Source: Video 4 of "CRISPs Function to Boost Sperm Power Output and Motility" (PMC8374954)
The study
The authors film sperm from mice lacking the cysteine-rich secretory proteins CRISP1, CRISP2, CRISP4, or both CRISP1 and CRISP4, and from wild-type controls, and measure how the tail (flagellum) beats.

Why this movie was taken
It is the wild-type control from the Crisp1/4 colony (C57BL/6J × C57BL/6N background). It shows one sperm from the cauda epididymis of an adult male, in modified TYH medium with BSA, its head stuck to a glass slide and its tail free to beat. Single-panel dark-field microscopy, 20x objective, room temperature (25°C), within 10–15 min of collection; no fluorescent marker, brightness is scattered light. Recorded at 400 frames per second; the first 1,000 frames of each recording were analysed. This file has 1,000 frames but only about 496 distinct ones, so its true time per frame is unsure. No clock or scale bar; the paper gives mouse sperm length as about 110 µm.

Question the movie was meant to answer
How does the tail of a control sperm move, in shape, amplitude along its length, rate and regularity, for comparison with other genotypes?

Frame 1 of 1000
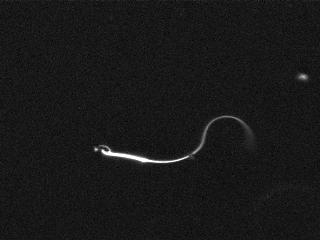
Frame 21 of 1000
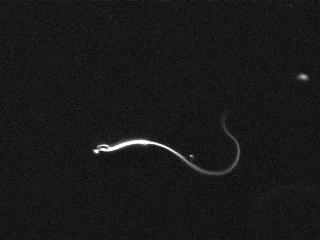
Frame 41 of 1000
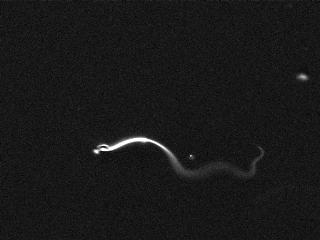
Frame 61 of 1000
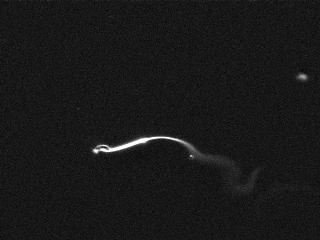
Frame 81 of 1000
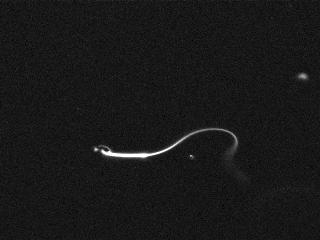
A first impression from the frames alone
The mean direction of the beat creeps to one side over about eight cycles, then resets after the aborted stroke. Seen: in the kymograph the arched extreme of the midpiece moves steadily toward the opposite-curve side from the first cycles to about frame 610, then jumps back by about frame 735. In comparable sampled phases the distal crest also reaches less far toward the arched side through frames 1, 172, 257, 343 and 428, and recovers by frames 713, 799, 913 and 999. Slow loading followed by fast release resembles relaxation. Inference: strain or twist could build at the head-glass bond and slip back, or a slow signal such as calcium could bias the dynein until a failed stroke resets it.

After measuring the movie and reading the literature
A sperm's beat drifts sideways, then recovers
In one tethered mouse sperm the average direction of the beat shifted to one side over about four beats, stayed there for about four more, and returned at a single failed stroke; the cause is untested and one event cannot show that the stroke reset it.

This rests on one drift and one recovery in one cell of six. Whether the failed stroke caused the recovery, and what caused the drift, cannot be tested here. An added test also went against my first draft, which said the tail began to recover before that stroke; I withdraw that.

I traced the tail in all 500 decoded frames, registered the head separately and repeated the key measure without a tracker.

The drift is real. The arched extreme of the midpiece falls from 17.6 to 9.6 degrees over eight beats and is back at 18-20 after the failed stroke. Fixed debris stays put. The cycle-mean angle, however, levels off about half way, by frames 340-400.

Is it the head or the tail? Both. The head rocks 20-25 degrees every beat, and at the arched extreme its axis creeps about 7 degrees and returns. It accounts for about 70% of the midpiece creep; the remainder is not significant. Further along, mean direction relative to the head swings from +5 to -12 degrees and later returns to +5. So mean tail bend changes, and the proposed refutation by head motion alone fails.

When does it recover? Using only one-beat averages that end before the stroke, tail height goes from about -9 to -28 pixels by frame 403, partly recovers to -20.5 at 523, and is again -27.7 at 571. The tail was thus still displaced when the stroke failed, and recovery coincides with it, 1 of 1. The beat is slower afterwards, and no new creep appears in the three remaining beats.

Is the drift special? Cycle means are correlated from beat to beat here (p 0.006 at mid-tail) and in two of five other cells; the size of wander is similar in others. None of the five shows drift then reset, but none has a comparable failed stroke followed by enough beats.

The simplest reading is slow, correlated wander of tail bend with a head that turns on a compliant tether. A motor bias cleared by the failed stroke remains possible. A slipping bond is less likely, since the head returns to its starting orientation and the distal change is not carried by the head. Beat-plane roll may contribute, because head brightness changes.

The paper averages the shape over time and, in the text read, all six figures and the supplements seen, reports no drift or reset. Nearest is slow variation of asymmetry in tethered human sperm; noisy beating and head rotation in this same mouse assay are also published. What is left is one mouse example whose displacement ends at a failed stroke.

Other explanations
1. A slow bias of the motors (calcium or other) that the failed stroke resets (about 15%). For: mean tail bend and beat period both differ before and after; recovery coincides with the stroke, 1 of 1. Against: drift levels off early; 0 of 5 repeats; no calcium measured.
2. Strain at the head-glass bond that slips back (about 10%). For: head takes part in the drift and returns within about one stroke. Against: the head comes back to the orientation it started from, as an elastic tether would; the distal bend changes relative to the head, which a bond slip alone does not give. Head angle during the failed stroke (about -55 deg) is an extrapolation because the fit fails there.
3. Roll or tilt of the beat plane (about 12%). For: head-tip brightness at the trough falls from 1387 to about 930-1000 and at the arched extreme from about 3400 to 2960; the arched-side value recovers after the stroke; the low half of the beat is blurred. Against: trough brightness stays low (922, 837) in two of the three beats after the stroke while the direction has recovered. Two-dimensional imaging cannot exclude it.
4. Stage drift, splice or tracker artefact (about 3%). Against: static debris, few repeats, tracker-free agreement.

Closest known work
Nearest: PMC5680276 (opened in passages): tethered human sperm whose rotation velocity varies slowly, with average curvature and second harmonic sometimes following the same course. Same: slow spontaneous change of beat asymmetry in a tethered cell. Differs: human sperm, cell revolves about the tether, no failed stroke in the passages read. What is left as new is one mouse example in which a displaced mean bend ends at a failed stroke.
PMC8159377 (opened in passages): same tethered mouse assay; the head rotates about the tether, beating is 'periodic but noisy', mean shape is asymmetric. Differs: mean shape is averaged over time.
PMC4354980 (opened in passages): loosely tethered mouse sperm; changes of direction come with rolling or detachment.
PMC7616081 (opened in passages): Chlamydomonas beat intervals correlated over hundreds of beats, with a calcium suggestion. Differs: period, not direction; another organism.

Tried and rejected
Withdrawn: 'distal recovery starts before the failed stroke'. Pre-stroke windows show a partial recovery that was lost; peak-to-peak cycles agree (height -21.2 then -26.6 px).
Rejected: head rotation as the whole explanation (distal head-relative bend changes); independent beat-to-beat noise (shuffle p 0.006 at mid-tail, though 0.059 further out with all cycles); a steady ramp up to the stroke (plateau).
Against the drift: within-midpiece bend has no trend (p 0.65), and the cycle-mean midpiece trend over seven beats is not significant (rho -0.68, p 0.09). The arched-extreme trend was chosen after seeing it; the best 8-beat window in other cells reaches |rho| 0.71-0.90.
Beat counts depend on the tail position used to mark them: mid-tail marking in this movie gives periods of 56-148 file frames.
Long beats in other movies as a reset test: no comparable failed stroke with enough beats after it.

